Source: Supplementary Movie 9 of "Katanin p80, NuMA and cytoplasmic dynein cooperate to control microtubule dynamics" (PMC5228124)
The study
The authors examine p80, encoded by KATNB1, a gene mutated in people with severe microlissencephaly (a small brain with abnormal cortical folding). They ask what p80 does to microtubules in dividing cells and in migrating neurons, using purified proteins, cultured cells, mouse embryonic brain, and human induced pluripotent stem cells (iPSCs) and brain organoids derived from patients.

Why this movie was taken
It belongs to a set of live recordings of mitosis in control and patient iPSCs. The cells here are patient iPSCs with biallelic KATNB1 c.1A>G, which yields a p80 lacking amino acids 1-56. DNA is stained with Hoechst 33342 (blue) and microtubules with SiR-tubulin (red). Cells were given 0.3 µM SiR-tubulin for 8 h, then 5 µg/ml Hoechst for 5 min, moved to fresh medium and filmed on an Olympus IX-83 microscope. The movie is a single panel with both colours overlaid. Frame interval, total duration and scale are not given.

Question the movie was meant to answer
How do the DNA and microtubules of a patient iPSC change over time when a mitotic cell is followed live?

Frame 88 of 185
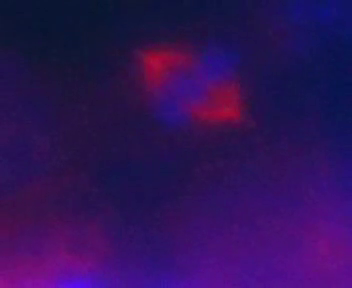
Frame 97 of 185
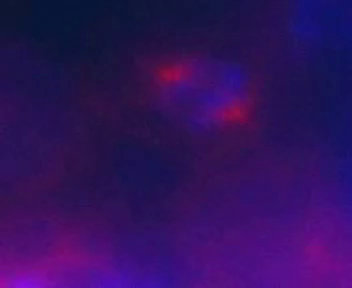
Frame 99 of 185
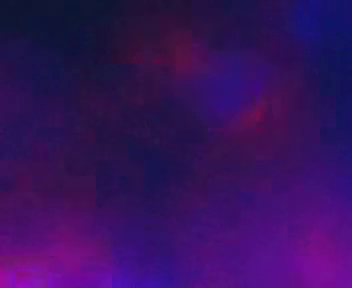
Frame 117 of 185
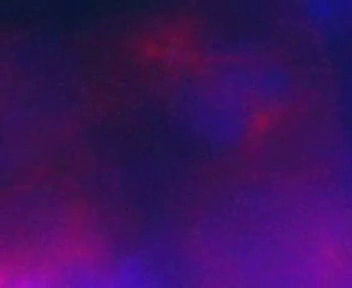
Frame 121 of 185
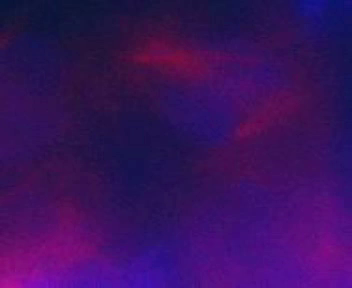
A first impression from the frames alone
Chromosomes held in an ordered metaphase plate spread into one nucleus-like body with no visible anaphase. Seen: one Hoechst band lies between two opposed SiR-tubulin arrays (frame 88). It becomes short and wide (90-97), then a smooth single mass (99-106), then a larger, dimmer oval (to 138). No paired sets move toward opposite poles and no furrow appears. Known: leaving mitosis normally needs the APC/C, which destroys securin and cyclin B1 together, so decondensation without visible separation is unusual from an apparently aligned plate. Inference: either cyclin B1 fell without effective cohesin cleavage (slippage), or cohesin was cut but the spindle no longer had the force to part the sisters. The authors' caption already describes reversal of condensation and aborted cytokinesis, so the event is known; which of these two routes it took is not.

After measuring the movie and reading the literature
Brief chromosome split, then one DNA body
In one filmed patient stem cell the chromosome plate may start to split at a single time point, after which the DNA loosens into one body; why this happened was not tested.

What is missing comes first. No z-stack, membrane marker, cohesin or cyclin reporter, rescue, or control movie with both dyes exists, so neither the mechanism nor the role of p80 can be tested here. Everything below concerns one cell.

That patient iPSC holds a bipolar spindle and an ordered plate for nine exposures, then ends as one dim, enlarged DNA body. This part of the observation is real. Each exposure is held for about ten frames, so the whole change rests on about five time points.

The statement that no anaphase is visible is doubtful. In 1 of 15 measured exposures, frames 89-98, the Hoechst mass is 73 by 56 px, against 105±3 by 37±2 in metaphase, and its profile along the spindle axis has two peaks about 30 px apart. The red is reduced to two compact polar foci. Movie 8, a patient cell that divides, shows a widened mass one exposure before clear separation. Simple tilt predicts a longer and wider plate than was measured.

Several measurements weaken this. The cleft is 7-9 % of contrast, against up to 5 % for the largest dip in other exposures. Movie 8's mass shortened only 9 % at the similar step. Gradients outside the cell fell about 15 % at frame 98 and the red background then rose, so imaging conditions were not fully steady. The poles seem to approach (89 to 76 px) where movie 8's part (116 to 130 px, over two exposures), but foci were paired by hand.

Afterwards the DNA is a single mass whose summed signal never halves, though that sum is noisy. I put an aborted anaphase at about 0.5, exit without parting at 0.28, one set out of plane at 0.15, and death or a focus change at 0.07. If the bands are sisters, cohesin was partly released, which favours the reader's second route; this is inference.

The cause is open. The authors warn of dye toxicity, movie 8 shows a bridge under the same dyes, and the related SiR-Hoechst entangles sisters. Against dye as the sole cause, one control cell in Fig. S3d reaches anaphase.

The sequence did not recur in 3 of 3 other movies opened. The source caption already reports aborted cytokinesis and reversal of condensation, and Fig. S3d shows one patient cell with a similar end. A brief pull, collapse, decondensation and approaching poles are described after SRBD1 loss. What is left as new is one possible case in a KATNB1 patient cell.

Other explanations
1) Slippage or exit without sister parting, including a tilted or buckled plate that mimics a split (0.28). For: one final body, shallow cleft, projected pole distance falls. Against: two bands and polar retraction of red. Pure tilt needs 34° and predicts width about 87 with length about 104 px; 56 and 73 were measured. That is a simple disc model and does not exclude a deforming plate.
2) Anaphase with one set out of plane (0.15). For: single plane, widefield, moving spindle, dim second band. Against: Hoechst sum not halved (weak test), final body larger than the plate, no second new mass in the field. Not excluded without z.
3) Dying cell or focus/exposure change (0.07). For: dye toxicity admitted by the authors; blue gradients outside the cell fall about 15 % at frame 98 (left 1.38 to 1.17, bottom 2.52 to 2.15), and mean red rises from 47 to 57 between frames 91 and 101. So conditions were not fully steady. Against: left blue gradient is back to 1.39 by 117, while the DNA stays enlarged and single; no fragmentation.
Dye/light entanglement is a possible cause of the best explanation. For: bridge in movie 8. Against as sole cause: the one control cell in S3d reaches anaphase with both markers.

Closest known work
Nearest, PMC11830093 (passages read): after SRBD1 loss, aligned chromatids are 'very briefly' pulled toward the poles, the attempt aborts, masses collapse and decondense, and poles are drawn together. Same visible sequence; differs in gene, H2B label, counted cells, spindle imaging and entanglement evidence. Left as new: only that one KATNB1 patient iPSC may do this.
PMC8098747 (passages read): blocked spindle elongation fails segregation despite poleward motion; EG5, PRC1/KIF4A.
PMC10509460 (passages read): SiR-Hoechst plus light entangles sisters and impairs elongation; a different dye from Hoechst 33342.
PMC7231051 (passages read): MCPH1 loss plus topo II inhibition; more distant.
PMC10620154 (passages read): light prolongs mitosis.
PMC4686863 (search abstract only): PICH-null cells in ICRF-193, non-disjunction and aborted cytokinesis.
PMC5228124: source. PMC5024344 and PMC4485387, recalled as earlier KATNB1 papers, could not be opened, so earlier patient-cell reports are unchecked.

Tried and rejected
'No visible anaphase' as a flat statement: not kept, as one exposure has anaphase-like geometry. Codec residue: unlikely, as the cleft sharpens while the exposure is held and is present at frame 97. Pure tilt: geometry disagrees in a simple disc model. Steady focus: not fully supported, see rival 3. Loss of one DNA set: not supported, but by a weak test. Top-right blue spot as daughter: rejected, already present at frame 74. Final nuclear size against movie 8 daughters: unusable, a daughter there fragments. Rates: impossible without frame interval or scale. My statement that inside-plate dips were <=0.5 % is withdrawn.

